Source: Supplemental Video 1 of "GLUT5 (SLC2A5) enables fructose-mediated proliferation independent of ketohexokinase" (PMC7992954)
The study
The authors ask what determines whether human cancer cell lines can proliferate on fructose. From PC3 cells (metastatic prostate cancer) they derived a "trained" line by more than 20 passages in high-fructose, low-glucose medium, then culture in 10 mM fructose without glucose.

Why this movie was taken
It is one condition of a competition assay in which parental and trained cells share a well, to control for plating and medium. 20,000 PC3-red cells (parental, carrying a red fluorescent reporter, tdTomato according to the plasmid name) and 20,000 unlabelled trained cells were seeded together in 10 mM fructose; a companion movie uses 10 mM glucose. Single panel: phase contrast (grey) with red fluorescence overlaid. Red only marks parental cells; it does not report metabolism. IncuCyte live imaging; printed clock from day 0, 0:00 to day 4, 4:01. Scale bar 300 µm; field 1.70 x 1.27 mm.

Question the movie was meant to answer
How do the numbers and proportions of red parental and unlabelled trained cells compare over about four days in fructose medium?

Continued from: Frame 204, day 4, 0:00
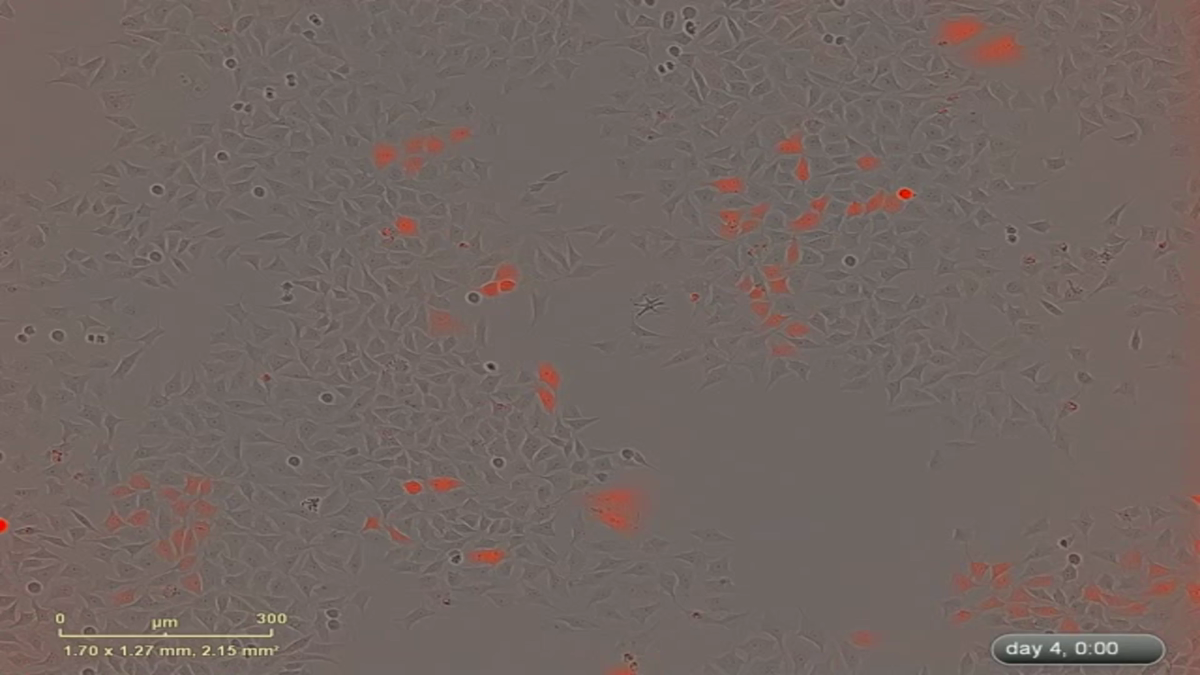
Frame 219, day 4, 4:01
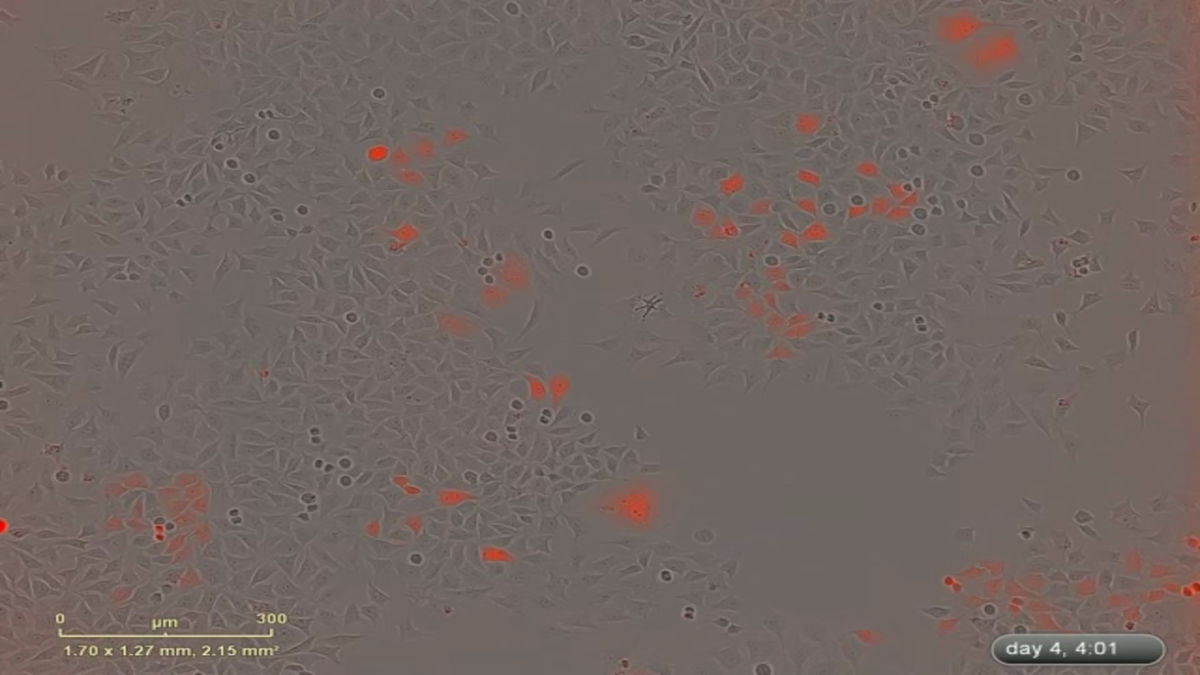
Trained cells finish the four days as the large majority, well over 90% by estimated count, reversing a modest parental lead at the start, and they are still cycling: more spheres and paired doublets stand among them than at 0:00, especially near the central parental pair. The many doublets favour mitosis, but these cells' fates lie beyond the movie.

Parental survivors divide too. The upper-right tdTomato-positive sphere became two cells by 1:11, and both have since flattened. One cell left of the large flat cell passed through a doublet into two, while a sphere in the column below the upper-right family arose by 1:11 and has flattened. Another has rounded at upper left. The large flat cell has drawn in and its two lobes have merged into one, without two cells parting.

Early parental death, followed by slower net growth from the few survivors, thus explains the imbalance. Training probably improved fructose uptake or phosphorylation, but neither is measured here. In the companion glucose well parental cells multiply from the first day, so the reporter alone or a general growth handicap is unlikely to explain their loss in fructose. The dark branched body remains in place, as expected of debris or a dead cell.

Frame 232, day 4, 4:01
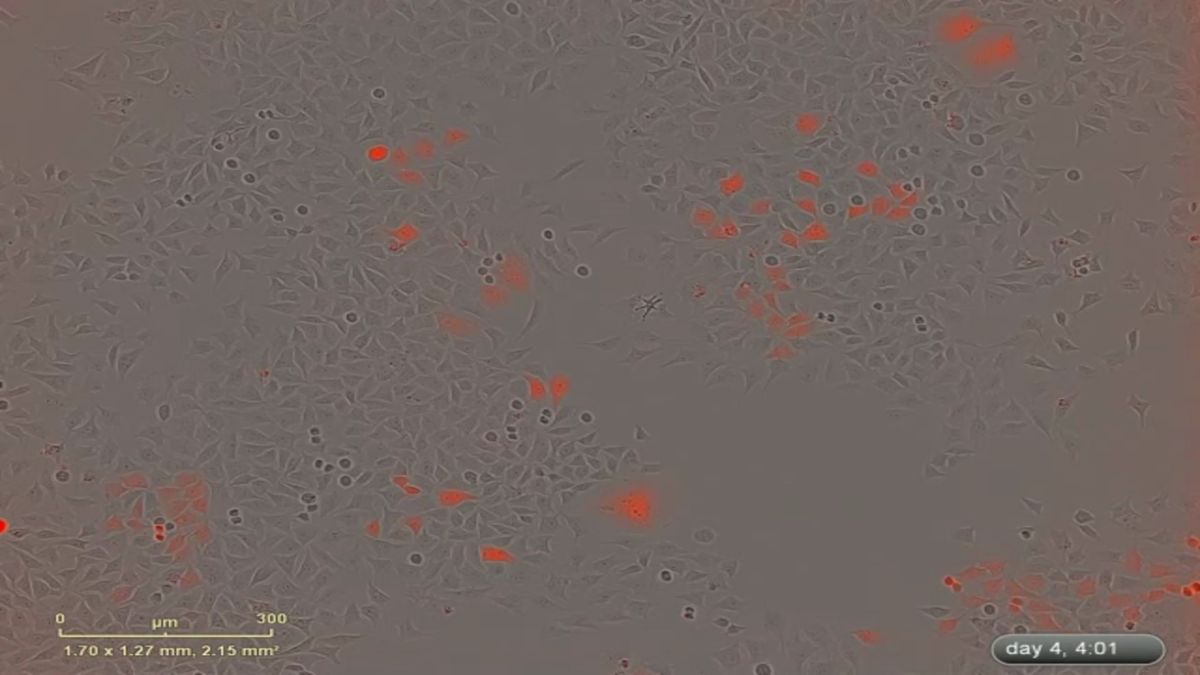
No biological time has passed: the clock still reads day 4, 4:01, and every trained and parental cell keeps its place and shape, so this is the last time point held on screen. The stillness does not mean that either population has stopped dividing.

The final doublets and spheres therefore stay unresolved. The unlabelled pairs near the central parental pair, the rounded tdTomato-positive cell at upper left and the bright parental doublets in the lower-right family are probably in mitosis, because most similar late cells went on to flatten into daughters, but a few could still be dying. Bare substrate remains between families, so the trained majority was reached before space ran out across the field. How the surviving parental cells fuel division also stays open, since tdTomato reports lineage and not fructose use.

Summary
Both PC3 populations must replace glucose with fructose as their sugar source, and they differ in how well they survive and divide on it. They began intermixed with a modest parental lead, about 60 tdTomato-positive to 45 to 50 unlabelled cells. From the first hours, parental cells contracted, blebbed and lost their reporter, consistent with apoptosis followed by membrane rupture. About half were gone by day 0, 20:00; some 22, mostly flat and attached, remained through day 1.

Trained cells divided from the start, and a few died. The earliest divisions could have used reserves, but sustained growth, doubling roughly every 22 hours, built families that spread and merged by days 2 to 4, so continued fructose use is likely.

Parental survivors were not permanently arrested. From about day 2 they multiplied into labelled families, doubling overall about every 32 hours. Training probably improved fructose uptake or phosphorylation, supplying ATP, redox power and biosynthetic carbon, but the movie measures none of these. In lung adenocarcinoma cells, depleting the fructose transporter GLUT5 slows growth in fructose medium and raises apoptosis (PMC5841403). Glutamine or shared metabolites may also contribute, although amino acids could not replace glucose for growth in two breast cancer lines (PMC5622605).

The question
The movie answers the question clearly for proportions. By approximate count, trained cells rose from somewhat under half the population to well over 90%, from about 47 to roughly 1,100. Parental cells fell from about 60 to about 22, then recovered to about 75 to 80, modestly above their start. Day 0, 0:00, day 1, 16:00 and day 4, 4:01 show this best.

It answers the cause only partly. Unlabelled ghosts and any parental cells that silenced tdTomato would be miscounted as trained, though ghosts are few by the end. In the companion glucose well there was no early parental death wave: labelled cells increased about eightfold by day 2, 20:00 and stayed near two-fifths of all cells through day 2, 4:01. Plating damage, reporter stress or a general growth advantage of trained cells therefore cannot easily explain the fructose result. Each condition is one well here, so swapped labels and replicates are still needed.

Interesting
Parental numbers fell and then rebounded unevenly. Two groups, each traceable to about two or three visible cells on day 1, supplied roughly two-fifths of the final parental cells, while other labelled cells stayed single for days. The lower-left group doubled nearly as fast as trained cells. These founders may have been pre-existing fructose users, adapted during the movie, or been fed by trained neighbours. I am confident of the uneven rebound but not its cause. Parental cells cultured alone or in trained-cell conditioned medium, with lineage barcodes and 13C-fructose tracing, could separate these.

A few tdTomato-positive cells became very large. One at the top edge divided into two large cells around day 3, 12:00. The flat one near the central gap never separated, but its label split into two lobes from day 3, 16:00 to day 4, 1:11 and then merged, so it may be binucleate, polyploid or two overlapping cells; senescence is also possible. DNA content, a membrane label, p21 and senescence-associated β-galactosidase staining would test this.

Neighbouring trained cells often rounded together, as beneath the upper parental cell around day 2, 1:11 and at far upper left around day 3, 20:00. Sisters may inherit cycle timing, or local conditions may coordinate them. My confidence is moderate, because time points are usually about four hours apart. FUCCI imaging every few minutes, compared with randomised lineages, would test this.

